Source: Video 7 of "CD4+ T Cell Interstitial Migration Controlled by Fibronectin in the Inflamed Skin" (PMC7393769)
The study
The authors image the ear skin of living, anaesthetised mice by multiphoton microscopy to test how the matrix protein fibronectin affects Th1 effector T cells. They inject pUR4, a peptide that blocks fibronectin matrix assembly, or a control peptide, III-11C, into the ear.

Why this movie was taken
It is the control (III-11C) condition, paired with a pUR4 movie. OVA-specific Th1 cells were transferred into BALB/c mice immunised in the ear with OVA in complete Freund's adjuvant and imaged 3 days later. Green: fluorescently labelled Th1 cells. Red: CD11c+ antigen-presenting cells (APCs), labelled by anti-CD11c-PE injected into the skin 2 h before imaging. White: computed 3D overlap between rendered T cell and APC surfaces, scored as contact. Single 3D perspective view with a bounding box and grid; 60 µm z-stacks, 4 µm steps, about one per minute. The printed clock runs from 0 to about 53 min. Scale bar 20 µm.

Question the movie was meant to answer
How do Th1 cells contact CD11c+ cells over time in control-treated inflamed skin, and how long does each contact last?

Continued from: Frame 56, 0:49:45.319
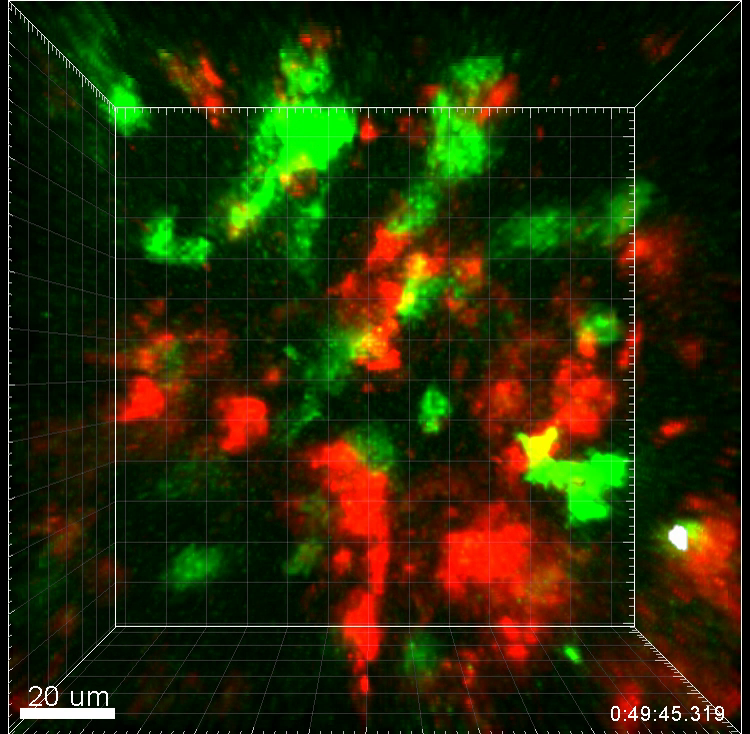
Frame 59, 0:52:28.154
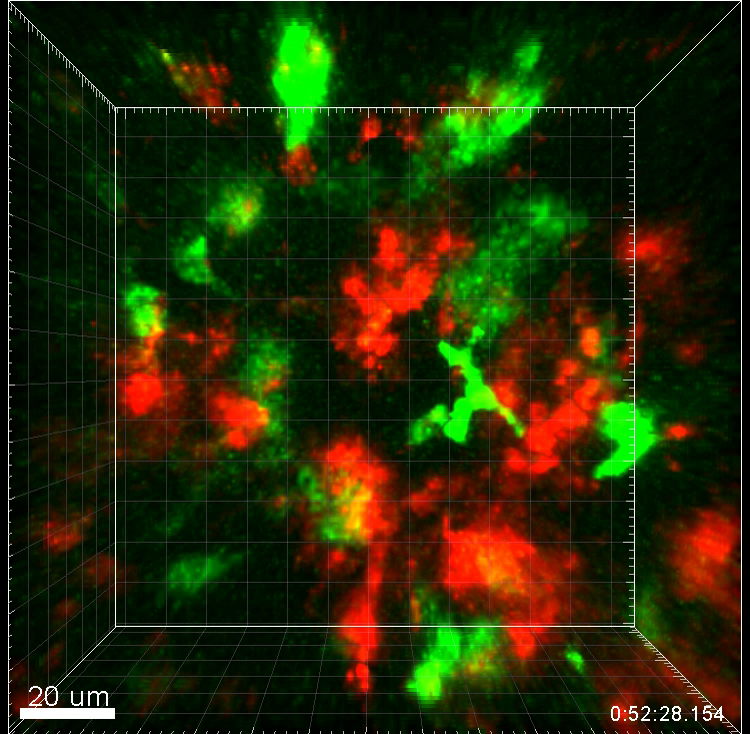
The Th1 cells are switching from contact back to search. The far-right hold ends between 50:39 and 51:33 after about 6–8 min, and its T cell disappears from that APC. At the right-hand APCs, the arm becomes the front of a Th1 cell that separates from the pair: it pulls away from its neighbour and crawls about 20 µm at roughly 7 µm/min. By 52:28 it has several branches and a thin tail still pointing toward the APC, suggesting that actin-driven fronts compete while the rear lags. A separate, dimmer Th1 cell lies beside its lowest branch.

The bright upper cell scores one brief touch at its front, then draws in its rear, leaving the first patch behind. The central APC's flank loses its mixed signal, so the gliding Th1 cells have probably detached. On the elongated APC, T-cell signal moves back down about 10 µm, consistent with continued scanning.

No contact is scored in the last two time points, although mixed signal persists. Most measured contacts lasted minutes; the central one, about 30 min, was exceptional.

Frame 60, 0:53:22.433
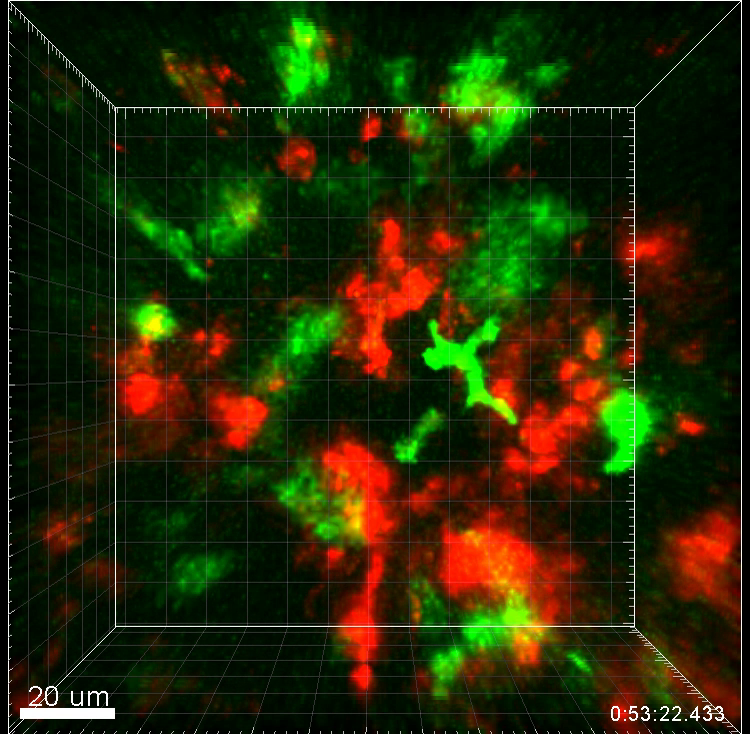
The Th1 cells end the movie still searching. The branched cell settles on one direction: its lower-left branch is gone, its opposite end broadens and splits into new arms, and its tail has barely moved from the right-hand APCs. Actin polymerisation probably won out at that end while the rear stayed adherent. The dimmer Th1 cell that lay beside the lost branch remains as a separate body, so the branch was withdrawn rather than pinched off.

Another Th1 cell appears to leave the left-hand APC, which loses its mixed signal, and stretches about 12 µm to the edge of the central APC, suggesting movement between APC partners. At the top, a bright Th1 cell withdraws from a small CD11c+ patch and dims, perhaps leaving the imaged depth. T-cell signal also spreads onto the lower edge of the lower right APC, giving broad mixed signal.

None of this is scored as contact. Fibronectin's role in this mixture of scanning and occasional long holds requires the pUR4 comparison.

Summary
OVA-specific Th1 cells search the inflamed dermis by crawling and repeatedly engage CD11c+ APCs. Known work suggests that integrins, including fibronectin-binding αv integrins [PMC8143438], and actin support crawling, while antigen recognition can impose stops; none of these molecules is visible here. One Th1 cell was already on the central APC at 0:00. It crawled over it until about 3:37, held one flank until 13:34, moved again, crossed to the lower flank by 18:59, and circled to the upper edge between 25:19 and 27:08. Scoring lapsed at 28:56, returned as a dot, then ended by 30:45. Meanwhile, other Th1 cells travelled at about 5–10 µm/min, passing some APCs and attaching to others. One met the lower right APC by tip at about 35:16, spread by 37:59, repolarised and left by 44:19. On an elongated APC one Th1 cell apparently glided and left by 44:19, and at least one more then moved along it (44:19–52:28). A far-right hold ended by 51:33. At 53:22 the cells were still moving, and no contact was scored.

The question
Partly answered. Th1 contacts were varied and often mobile: glancing touches lasted single time points, most followed contacts lasted about 2–11 min, and the central one lasted about 30 min, a minimum because it began before recording. The frames at 0:00 and 23:31 show the long contact, 37:59 a strengthening new one, 47:02 two small ones, and 53:22 none scored. Durations are uncertain because sampling was about one per minute, 4 µm steps blur depth, and overlap dropped out while mixed signal persisted. Overlap reports proximity, not signalling. In the paired pUR4 movie one contact is scored at all 60 time points and shifts only about 3 µm, but one chosen example per condition cannot establish fibronectin's effect.

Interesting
1. The central Th1 cell alternated crawling and holding on one APC. It may switch between kinapse and synapse as antigen signalling fluctuates. The movement is fairly certain, its cause is not. Calcium or NFAT reporters with MHC II blockade could test it.

2. A Th1 cell stayed parked beside the central APC, without scored contact, from about 24:25 to 48:51, although passing T cells make its identity less sure after about 40:42. It may be held by matrix, an APC unlabelled by injected antibody, or recent activation. Parking is likely, the reason is a guess. A genetic CD11c or MHC II reporter plus fibronectin labelling, with pUR4 or αv blockade, could separate these.

3. A Th1 cell grew competing branches while its tail stayed near the right-hand APCs, then withdrew one (52:28–53:22). Rear adhesion may lag behind front protrusion, or matrix gaps may split the front. Confidence is moderate, because it rests on two time points. Faster imaging of sparsely labelled Lifeact T cells with matrix labelling, with integrin or myosin inhibition, could test it.

